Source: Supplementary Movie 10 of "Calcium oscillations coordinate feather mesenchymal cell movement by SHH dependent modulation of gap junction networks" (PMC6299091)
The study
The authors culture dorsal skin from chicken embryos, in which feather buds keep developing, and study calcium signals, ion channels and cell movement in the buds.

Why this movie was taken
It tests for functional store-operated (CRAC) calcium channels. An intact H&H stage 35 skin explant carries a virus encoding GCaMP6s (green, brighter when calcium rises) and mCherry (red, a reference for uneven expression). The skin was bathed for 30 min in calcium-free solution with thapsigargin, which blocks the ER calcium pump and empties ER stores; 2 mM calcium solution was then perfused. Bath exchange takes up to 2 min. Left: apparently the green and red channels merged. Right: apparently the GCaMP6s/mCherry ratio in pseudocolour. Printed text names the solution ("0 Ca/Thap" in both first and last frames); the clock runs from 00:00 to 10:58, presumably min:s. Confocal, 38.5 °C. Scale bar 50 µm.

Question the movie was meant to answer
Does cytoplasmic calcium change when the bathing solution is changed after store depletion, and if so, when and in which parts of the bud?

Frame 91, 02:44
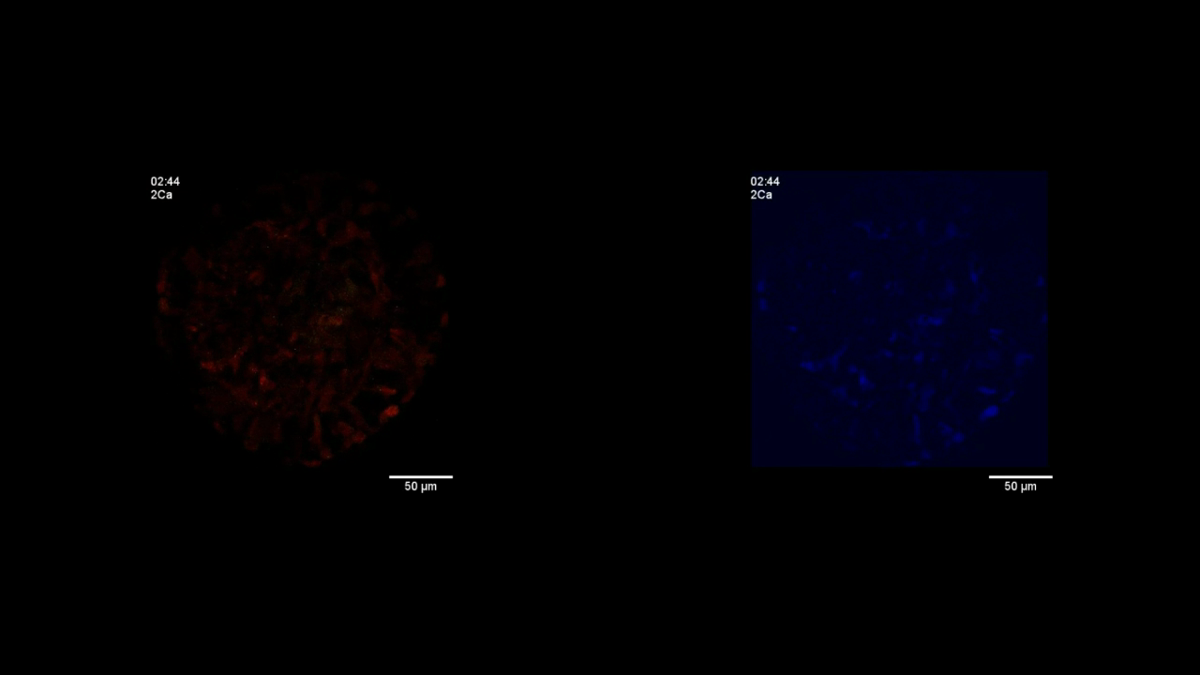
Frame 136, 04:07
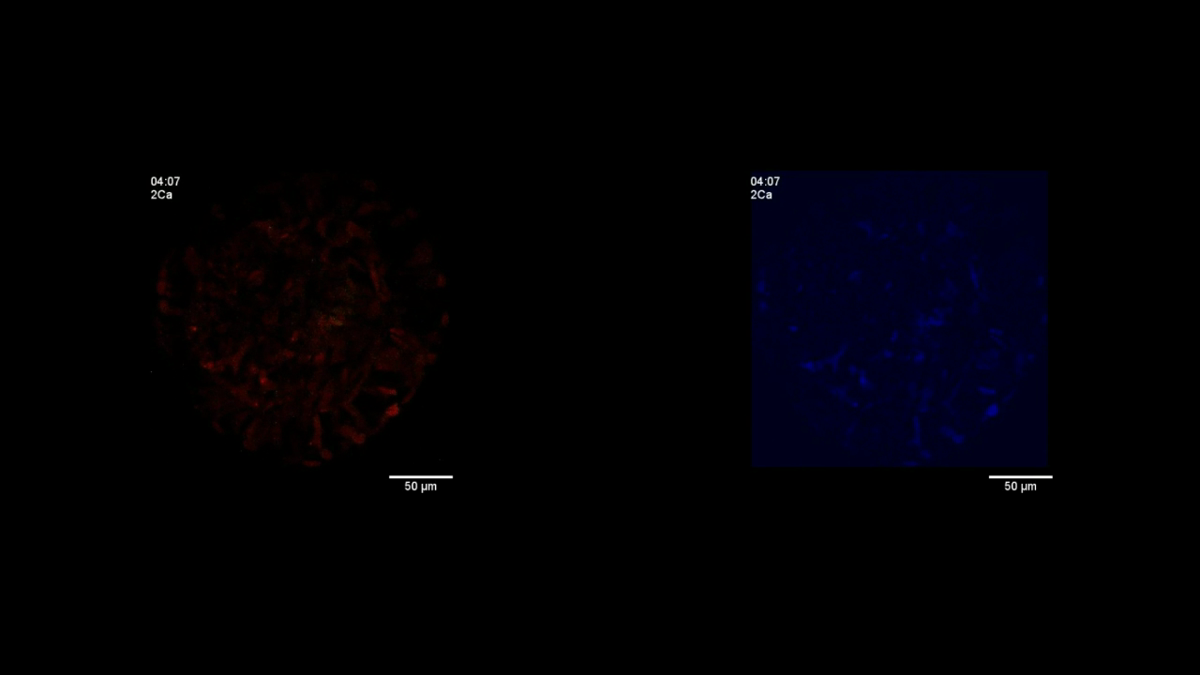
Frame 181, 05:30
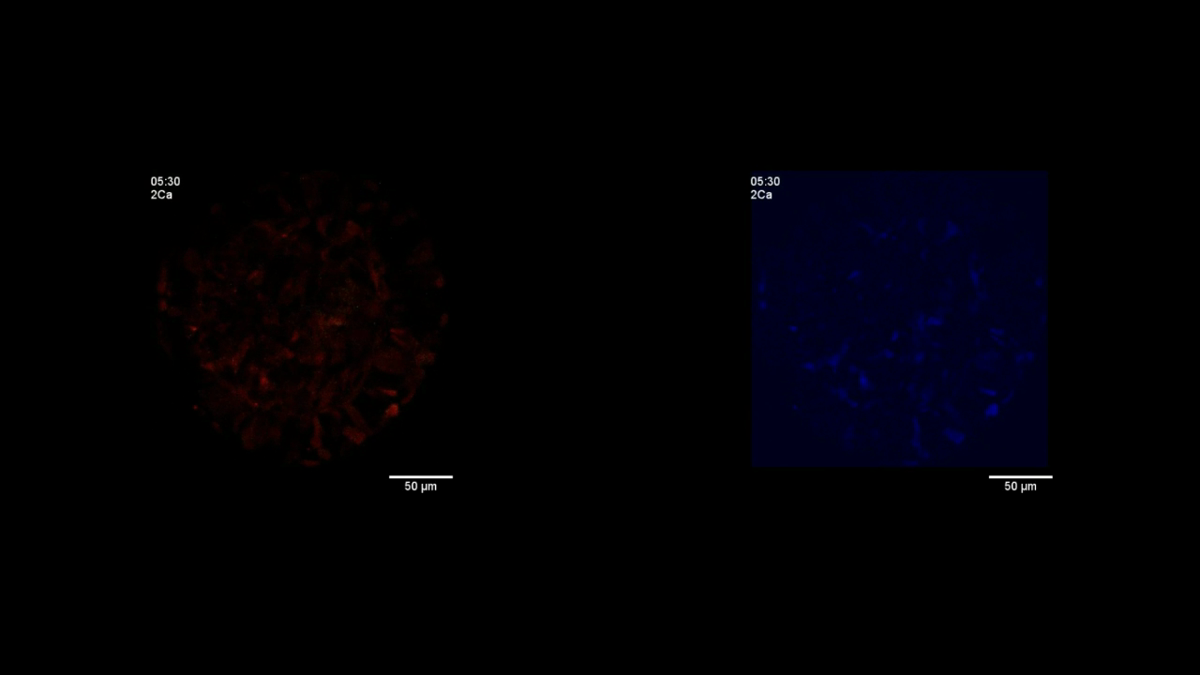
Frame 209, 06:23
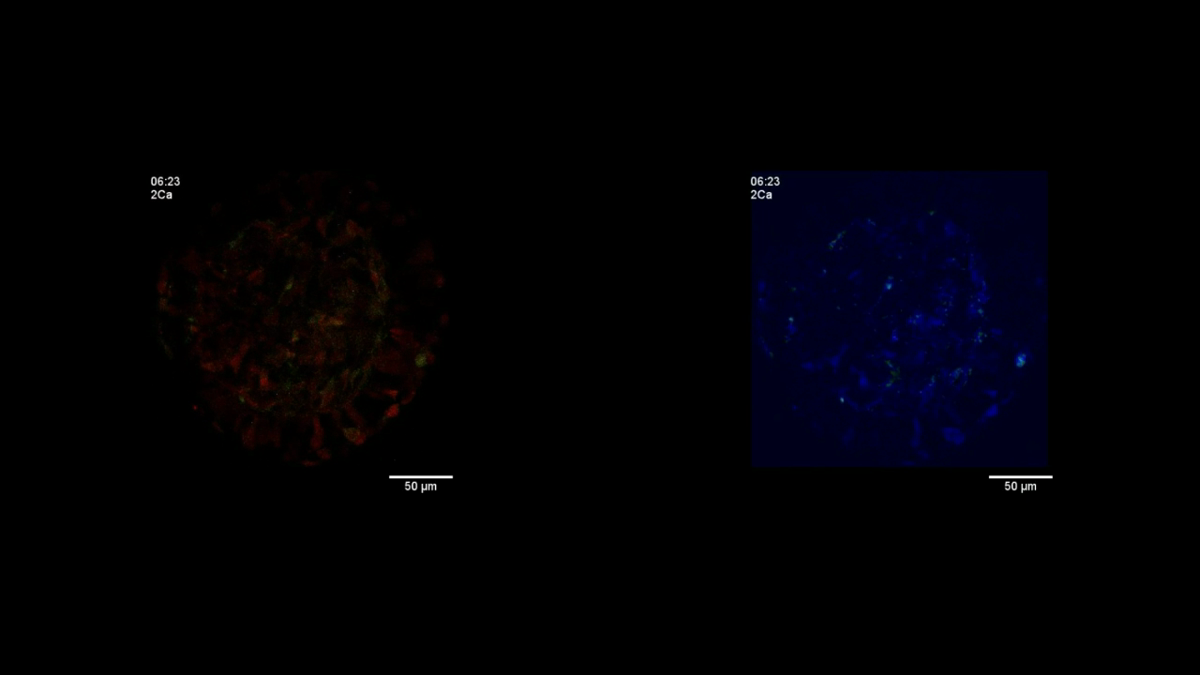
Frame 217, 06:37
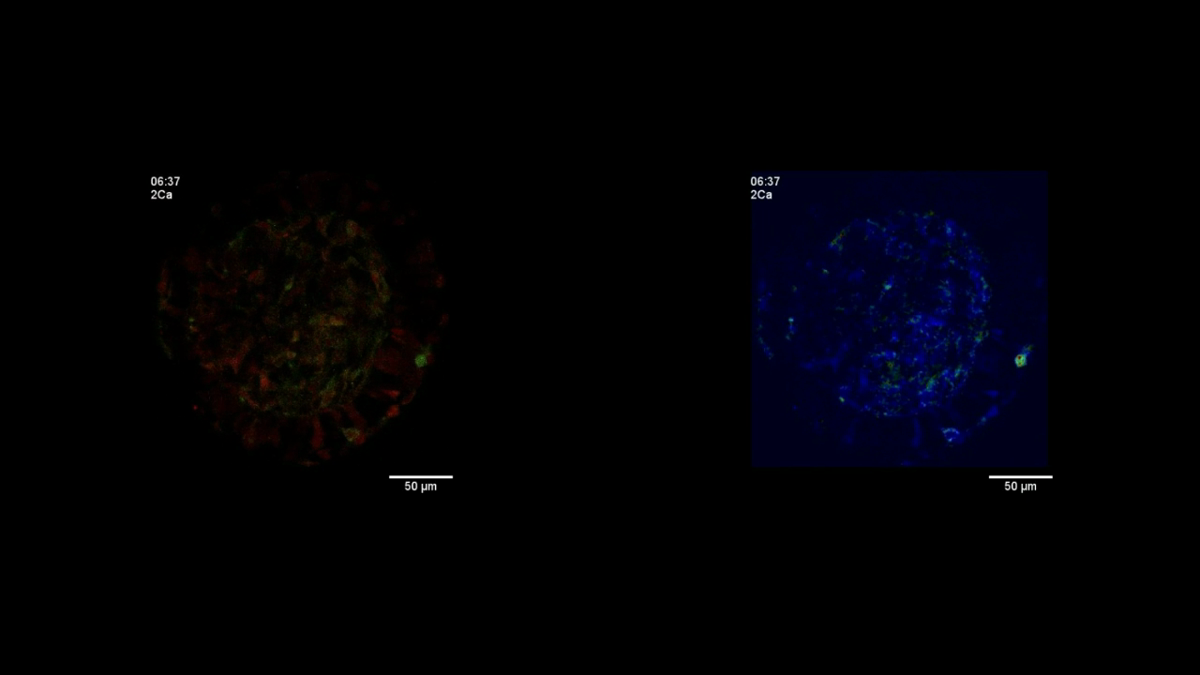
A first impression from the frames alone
Onset takes about twice as long as reversal, so a pure transport delay fits poorly. Seen: calcium is restored at about 02:00 and the bud stays flat until about 06:01, about 4 min. Calcium is removed at about 07:03, yet the lagging side is already slipping by about 08:45 and the leading side from about 09:00, a lag of 1.5 to 2 min. Inference: if calcium simply took 4 min to reach the cells through the same path, the tissue should have kept receiving calcium for about 4 min after the switch back. The early reversal fits a threshold better. External calcium may have to pass a level before entry beats export. Residual chelator or empty binding sites in the tissue may have to be filled first and then quickly remove calcium again; the background does not say whether the calcium-free solution held a chelator. Slow regaining of channel activity after a long time in zero calcium is another option (CRAC channels in other cells show calcium-dependent potentiation). A diffusion delay combined with a high threshold or a supralinear sensor could also give part of this asymmetry.

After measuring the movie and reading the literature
Slow calcium onset may reflect leftover chelator
When calcium is returned to calcium-starved feather skin the cells brighten about four minutes later, yet they start to dim only about two minutes after calcium is taken away, a mismatch that leftover chelator and slow diffusion could account for, although no experiment here tests that cause.

The cause proposed here is untested: no run without EGTA, no tracer dye and no perfusion record is available. What can be seen is the timing, in one bud.

Feather-bud skin was drained of its calcium stores and then given calcium again. The first reader noticed that cells took about four minutes to respond but began to recover sooner once calcium was withdrawn. The pixels confirm it. The solution label changes at 02:02 and 07:05. The bud core reaches 5% of its rise 250 s after the first change; after the second it peaks at 69 s and has lost 5% by 121 s. In 139 of 139 tiles the early onset lag exceeds the early fall lag. The factor of two holds only for early markers; at half height it is 1.4. The rise is already slowing about 20 s before removal in most regions, so some of the turn belongs to the response itself.

The reader wondered about a chelator. The calcium-free solution held 1 mM EGTA, and explants are 200-300 µm thick. Returning calcium must first use up the EGTA in the tissue, while withdrawal has no such wait. Of seven models, the two with EGTA fitted best; the simpler gave 252, 300, 125 and 209 s against 252, 296, 121 and 213 s. With many free parameters this shows sufficiency, not proof, and EGTA with fast diffusion failed.

The other movies help only in part. KCl steps, without EGTA, show similar early lags on and off in Movie 5 (61 and 56 s), while Movie 4 is two-step and mixed. With the CRAC blocker BTP2, one rim patch starts at 241 s and falls fast, but the core starts at 270 s and rises for about 3.4 minutes after removal. The fitted EGTA model predicts an onset that ignores entry strength, yet potentiation shifts little too, so this does not separate them. The same transport also makes KCl responses slower than observed unless K+ moves at least twice as fast, and still slower then. Different explants may differ in thickness. Epithelium and core start together with no inward front in the imaged plane. Late solution arrival with spontaneous decline of entry is the strongest rival.

The paper plots the trace (Fig. 2i), and the authors told reviewers that the delay reflects the tissue. In the passages read they neither compare the two lags nor name EGTA. The observation is sound in this recording; its cause most likely lies in the preparation, and its interest is low.

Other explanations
1. Late arrival of solution (about 220 s dead time) plus spontaneous decline of entry, so that the fall is not removal: rmse 0.056, half-fall not reached in the window. Against: KCl early lags of about 40-60 s and stated exchange within 2 min; for: slope peaks before removal, and valve timing is unverified. About 15%. 2. Slow calcium-dependent potentiation of CRAC channels: without EGTA rmse 0.069, onset too early at 200 s; with EGTA no improvement (0.039). Cutting entry moved its onset only from 198 to 160 s, so the BTP2 timing does not exclude it. About 8%. 3. Fixed binding sites in tissue without EGTA: rmse 0.071, onset 200 s; may act with EGTA. About 10%. 4. Diffusion with a steep sensor, or slow bath, without chelator: rmse 0.11-0.12, onset 172-184 s. About 5%. 5. Display, focus or bleaching artefact: green, ratio and 139 of 139 tiles agree. Under 2%. These percentages are judgement.

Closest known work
Nearest, opened: PMC6299091 (the source). Same recording plotted, delay noted and put down to tissue; left over is only the comparison of the two lags and the EGTA account. PMC13679927 (opened, passages): CRAC current in divalent-free solution depotentiates over tens of seconds in T cells; patch clamp, no tissue, shorter than 4 min. PMC8834118 (opened for a word search only): no match for potentiation. PMC6779814 (abstract only, not opened): EGTA reaction-diffusion modelling in channel nanodomains, a different scale. No paper on asymmetric calcium return in EGTA-soaked explants appeared in 8 searches of titles and abstracts, which is weak evidence of absence.

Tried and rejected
Inward front by radius: not found. EGTA with fast diffusion and bath exchange within 2 min: failed (rmse 0.307, random search). One transport model for both calcium and KCl: only roughly matched and too slow. My earlier argument that BTP2 rim timing rules against an intrinsic threshold is weakened: it is one rim patch in another explant, the BTP2 core starts later (270 s), and the potentiation model also shifts little. Automatic detection of label changes failed, so labels were read by eye. The first Movie 4 analysis used a wrong start and baseline and was redone. Supplementary Fig. 7 images could not be displayed.

